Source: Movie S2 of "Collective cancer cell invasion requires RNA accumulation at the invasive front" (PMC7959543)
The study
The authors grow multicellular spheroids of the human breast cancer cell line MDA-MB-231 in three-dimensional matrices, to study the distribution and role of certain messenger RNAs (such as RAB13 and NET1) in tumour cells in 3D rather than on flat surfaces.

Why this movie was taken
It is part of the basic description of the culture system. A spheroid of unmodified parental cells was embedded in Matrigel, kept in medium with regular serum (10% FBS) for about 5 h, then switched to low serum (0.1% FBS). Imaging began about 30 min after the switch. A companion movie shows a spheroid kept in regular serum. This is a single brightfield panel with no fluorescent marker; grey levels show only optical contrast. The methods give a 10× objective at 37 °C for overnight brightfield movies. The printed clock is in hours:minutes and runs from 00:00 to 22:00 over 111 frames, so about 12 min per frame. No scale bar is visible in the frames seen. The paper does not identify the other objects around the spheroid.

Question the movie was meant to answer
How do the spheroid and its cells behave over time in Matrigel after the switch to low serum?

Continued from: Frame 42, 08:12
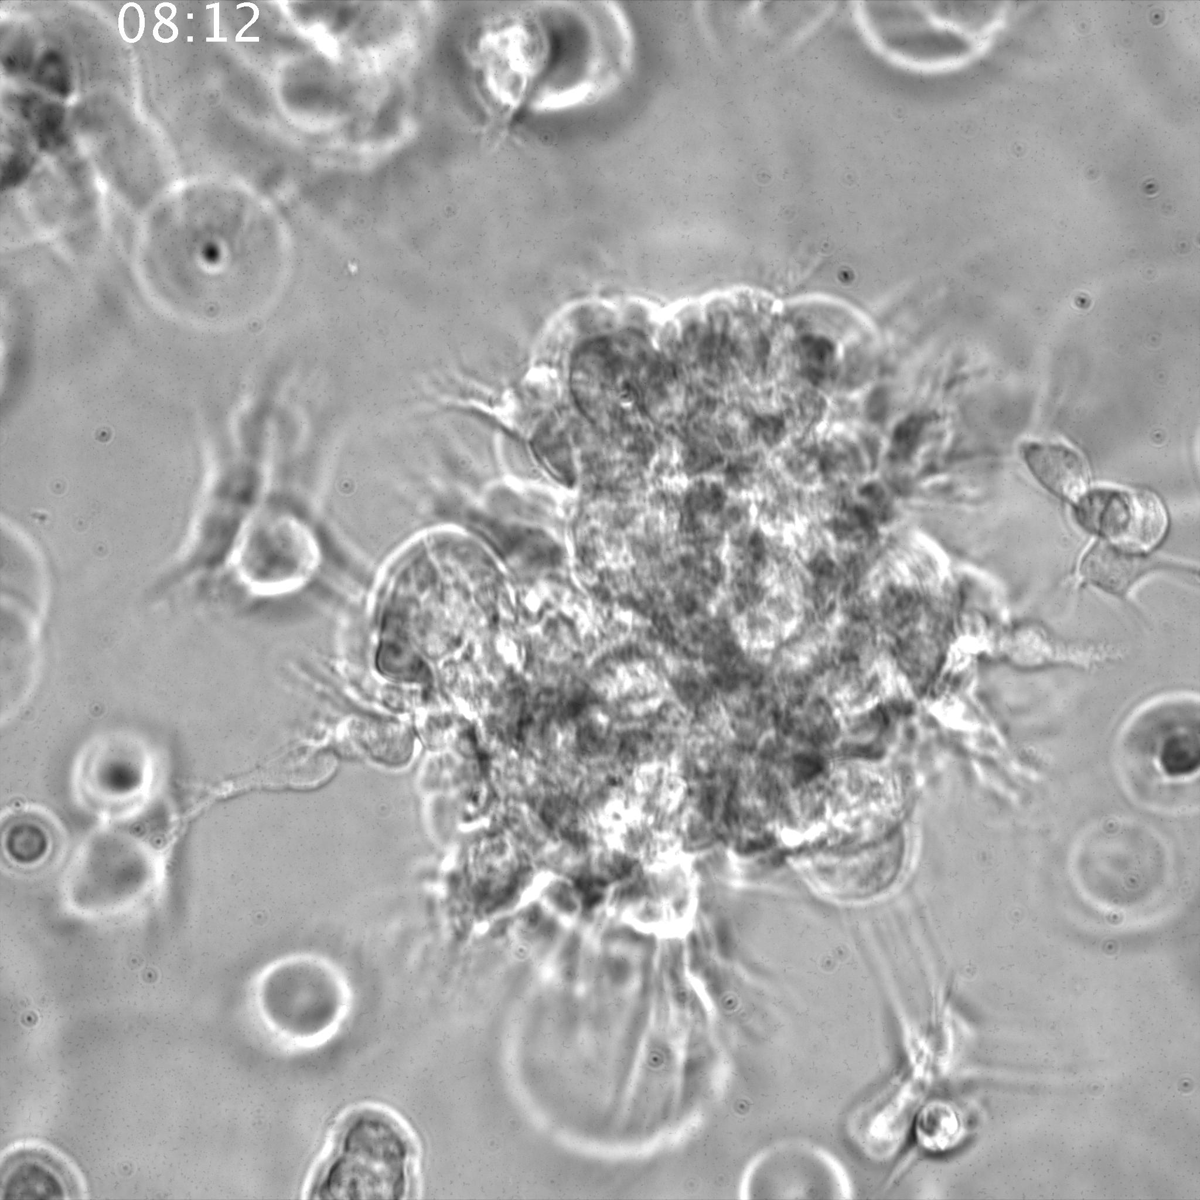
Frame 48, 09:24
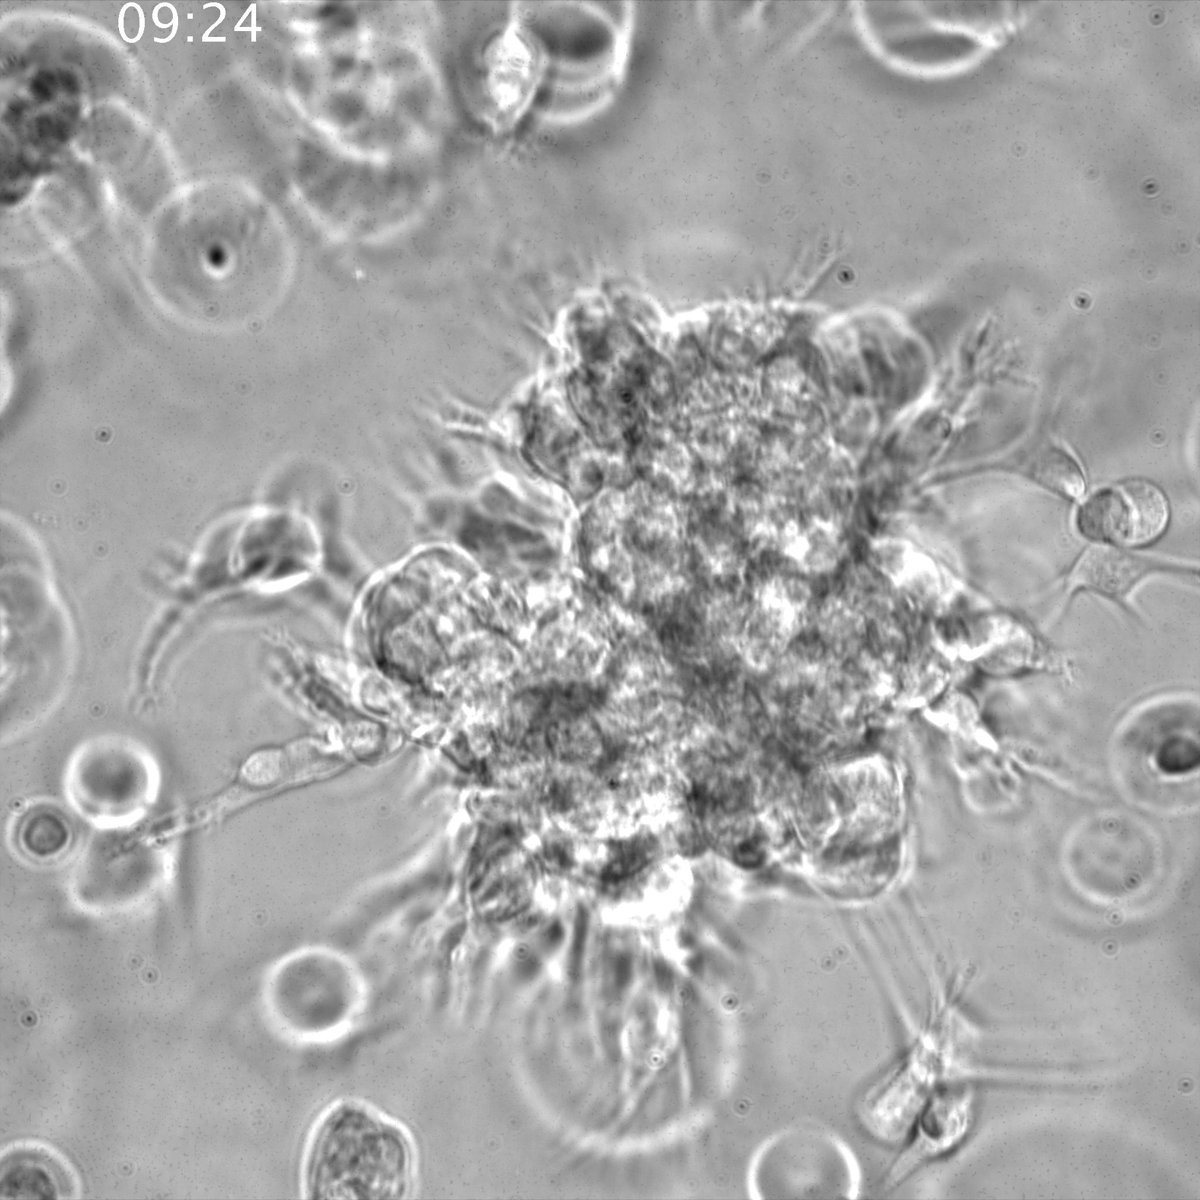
Cell contents are now travelling well out along the spheroid's protrusions. On the side lobe, the swelling in the long process moves steadily outward, and by 09:24 a smooth oval body, perhaps the nucleus, sits about halfway along it while more rounded bodies crowd the base. The tip hardly advances, so the front is probably anchored through integrins and actomyosin hauls the bulk forward. Just above it, a bundle of hairs thickens into a second, spiky process.

At the lower edge, a granular spindle appears among the hairs from about 08:24 and persists, reviving the idea of a cell following there. Near the upper lobe, an elongated body lines up behind a branched tip. On the opposite flank the process shortens as its body enlarges, so gains remain reversible.

The upper lobe's smooth rim gives way to granular cells with spikes. A neighbouring cell extends a long process to the spheroid's edge, though overlap in depth could mimic contact. No cell has clearly detached.

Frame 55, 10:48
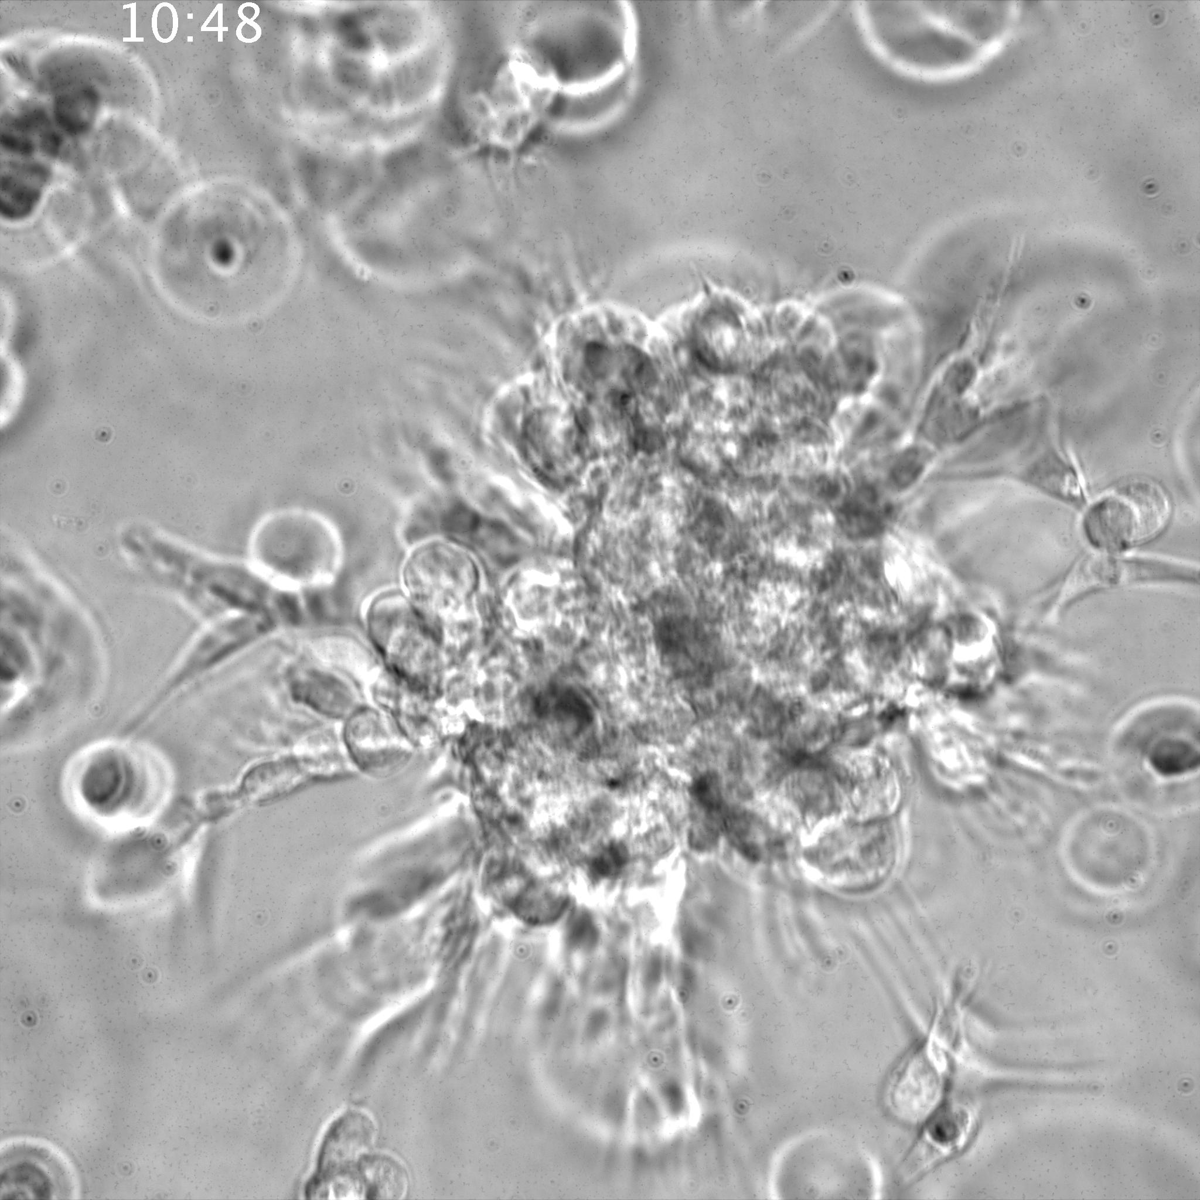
The spheroid's protrusions are turning into cell-filled strands, and travel is uneven from one to the next. Beside the upper lobe, the branched process lengthens into a straight spike with two bodies lined up behind it, so a second cell may be following the leader's path. At the lower edge, the granular spindle has moved outward and now ends in a blunt, body-like tip, which supports a cell following there. Between it and the side lobe, a new set of thick, tapering processes emerges, with a dark body at its base.

The side lobe's long process stalls: its swelling hardly advances and its tip draws back slightly, while a body now fills the second process above. On the opposite flank, the leading body rounds up closer to the mass, probably after losing grip. The side lobe's smooth dome becomes separate rounded cells between 10:00 and 10:24, through division or loosening. The neighbour beside that lobe sends two arms outward while its rear now runs into the lobe, so it is probably joining the spheroid. By 10:48 one arm meets a small round body that had lain free in the gel, apparently a small cell or fragment. No cell has clearly detached.

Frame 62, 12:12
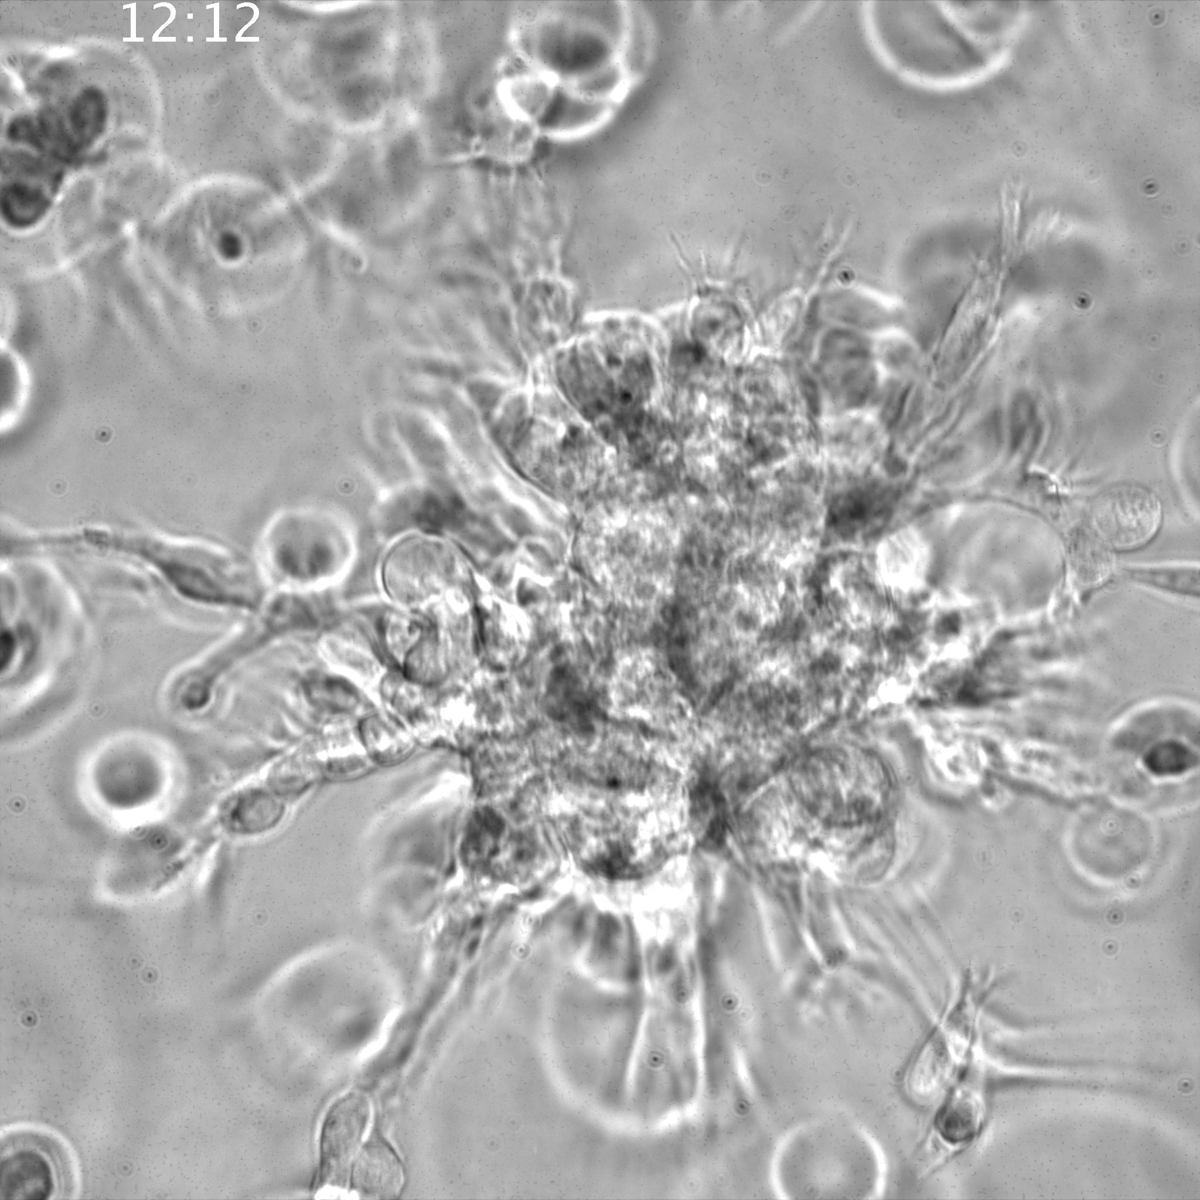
The spheroid's surface cells now advance in file. In the side lobe's long process, the oval body moves again after its stall and by 12:12 sits close behind the tip, with rounded segments lined up back to the lobe. This fits contraction resuming against a front anchored by integrins, with followers probably using the leader's track, which it may have widened or digested. The strand beside the upper lobe also lengthens as its body stretches outward. At the lower edge, tapering processes consolidate into one long strand reaching a small cluster, though overlap in depth could mimic contact.

The branched neighbour shows both how a cell settles on a direction and how an arm can pull. One arm extends far outward while the other shortens, and the small round body that the second arm met is carried in on its end, by about three of its own diameters between 10:36 and 12:12. The arm probably gripped this body and retracted under actomyosin tension, so its bulb is at least partly a captured cell or fragment rather than backflowing contents.

The upper lobe gains new spiky crowns, and the opposite flank's rounded body gives way to a spiky fan, so protrusion restarts there. No cell has clearly detached.

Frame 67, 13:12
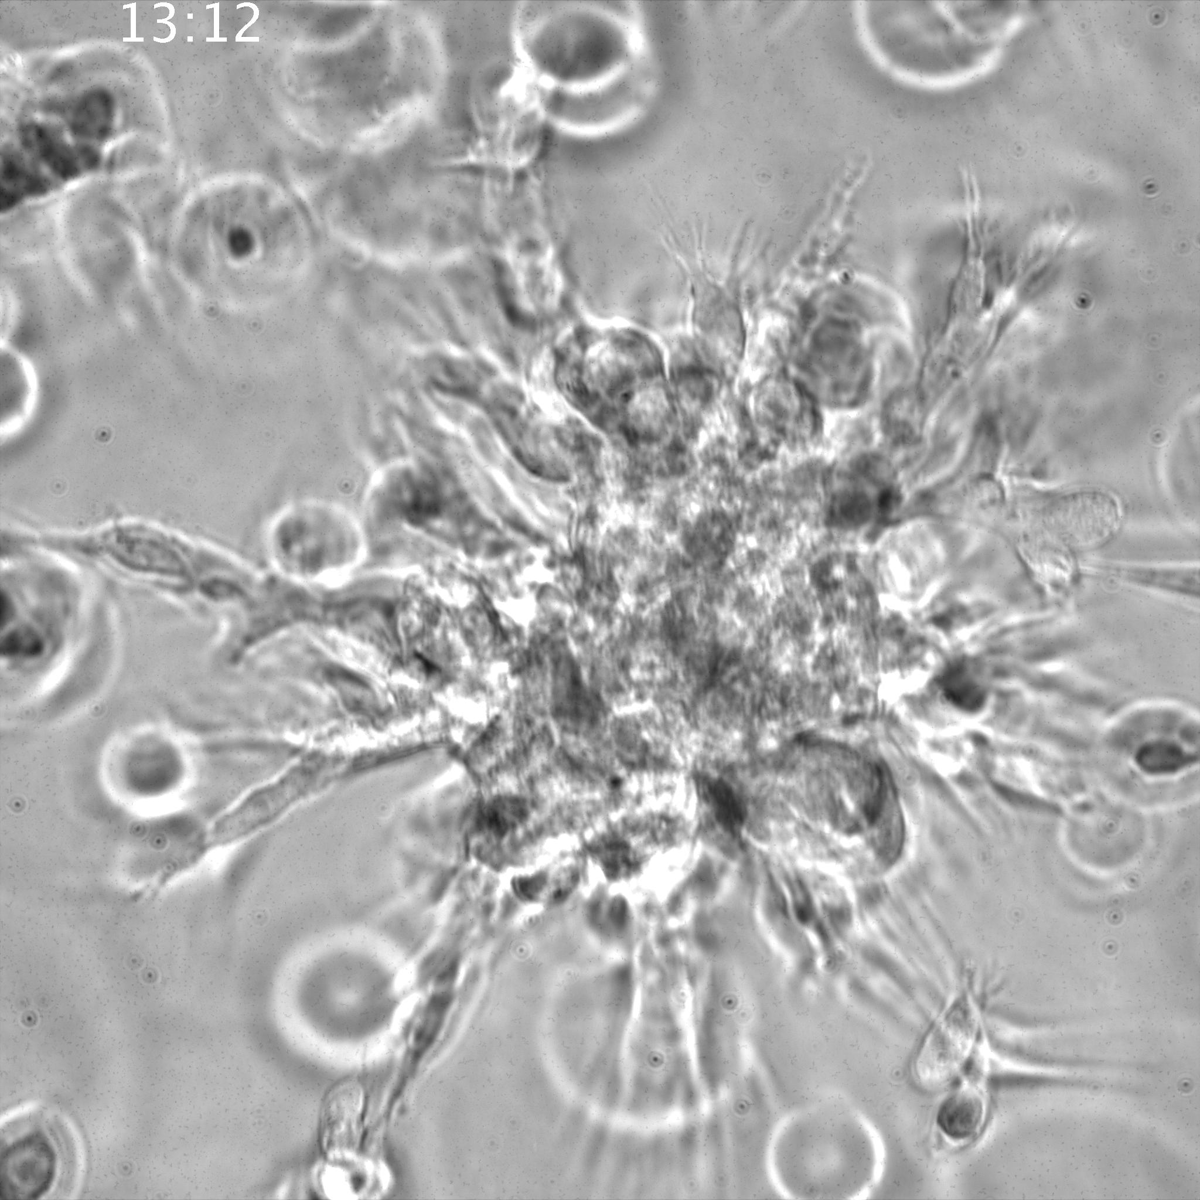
The spheroid's leading cells are changing from rounded bodies into elongated, spindle-shaped ones as they enter the Matrigel. In the side lobe's long process, the rounded segments disappear and one smooth spindle remains behind the tip, joined to the lobe by a narrow stalk. This weakens my reading of those segments as follower cells; some were probably bulges of the leader. In the strand near the lower edge, darker bodies now fill a stretch that was thin, so cells or their contents are probably moving outward there.

The upper lobe's crowned cell stretches into a pear shape, its spikes lengthening, while a neighbouring process extends steadily. The strand beside that lobe splits into two diverging tips, through branching or two leaders separating.

The spheroid is also linking up with its neighbours. The branched neighbour's losing arm shrinks to a stub, the body it carried no longer distinct, as its oval body sits in the winning arm and its rear runs unbroken into the side lobe. From the upper lobe a chain of bodies and processes now spans the gap to a cluster above, and a process on the opposite flank reaches a rounded neighbour, though depth overlap could mimic these contacts. No cell has clearly detached.

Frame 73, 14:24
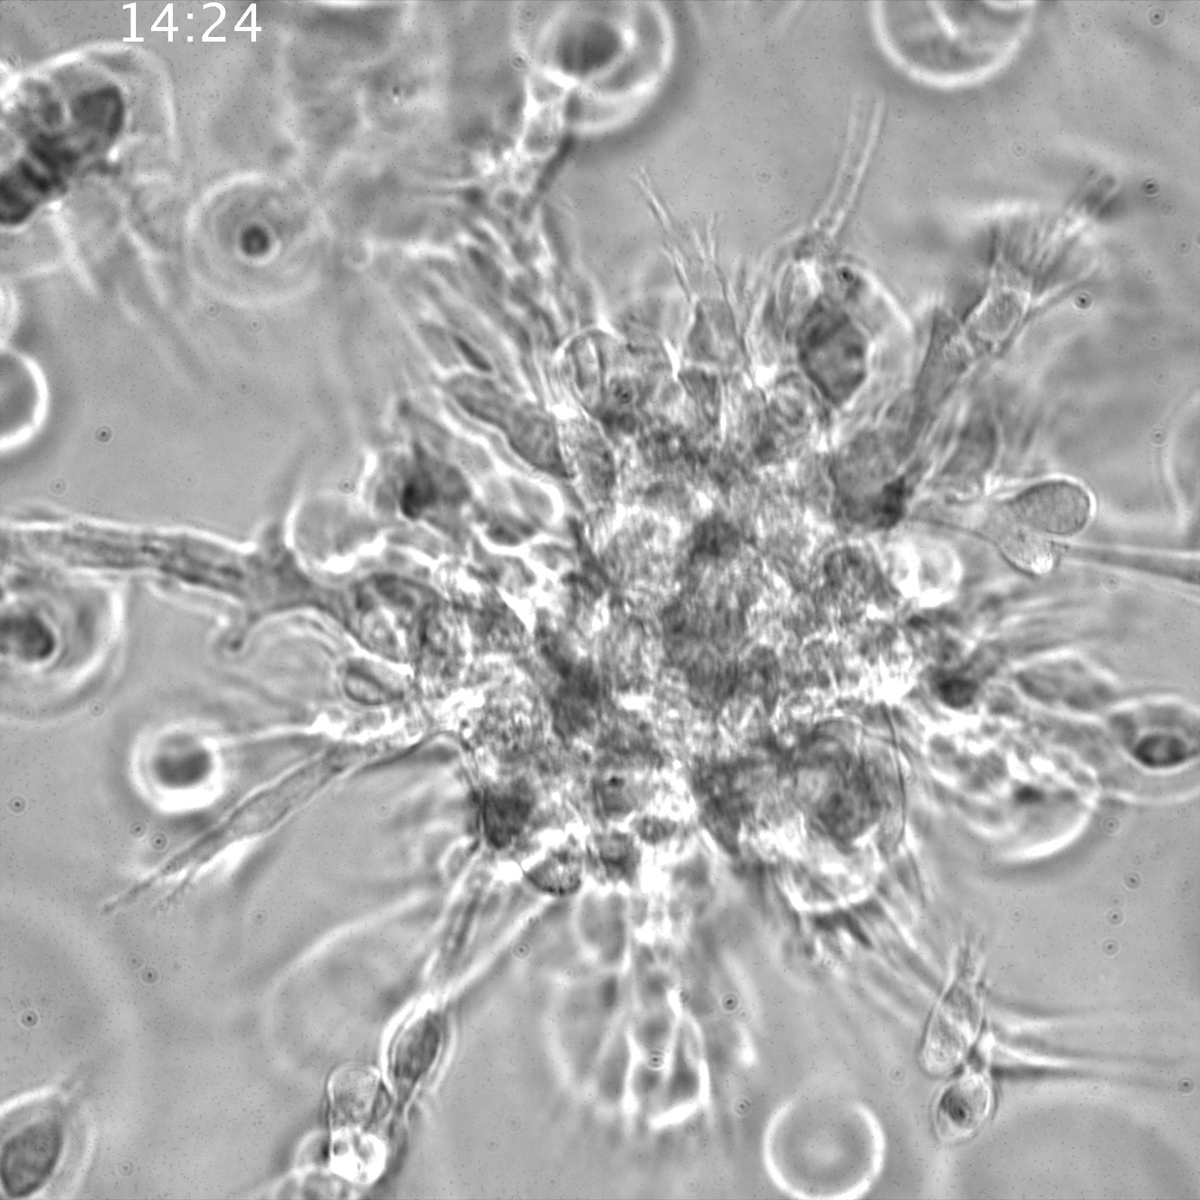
The spheroid's invasion is shifting from thin protrusions toward strands occupied by cell bodies, and neighbours are becoming part of it. The branched neighbour, now continuous with the side lobe, keeps its oval body almost in place while its front runs out of view, and the narrow stretch between body and lobe fills into a broad, even strand. Lobe cells or the neighbour's own cytoplasm could be filling a path already opened in the Matrigel. Below it, the side lobe's own leader loses its blunt end and stretches into a taper. Near the lower edge, a distinct spindle-shaped cell emerges from the strand close to the small cluster, linked back by thin processes, which supports a cell body travelling there.

Beside the upper lobe, the two diverging tips give way to one strand with a cell body behind a brush of fine spikes. This favours one leader that branched its front over two leaders separating. The fan at the bottom of the mass also gains rounded outlines among its hairs, perhaps bodies following.

On the opposite flank, the rounded neighbour that a process had reached, almost still until then, shifts toward the mass from about 13:36 and becomes a pale dome against the flank. The process has probably pulled it in. No cell has clearly detached.

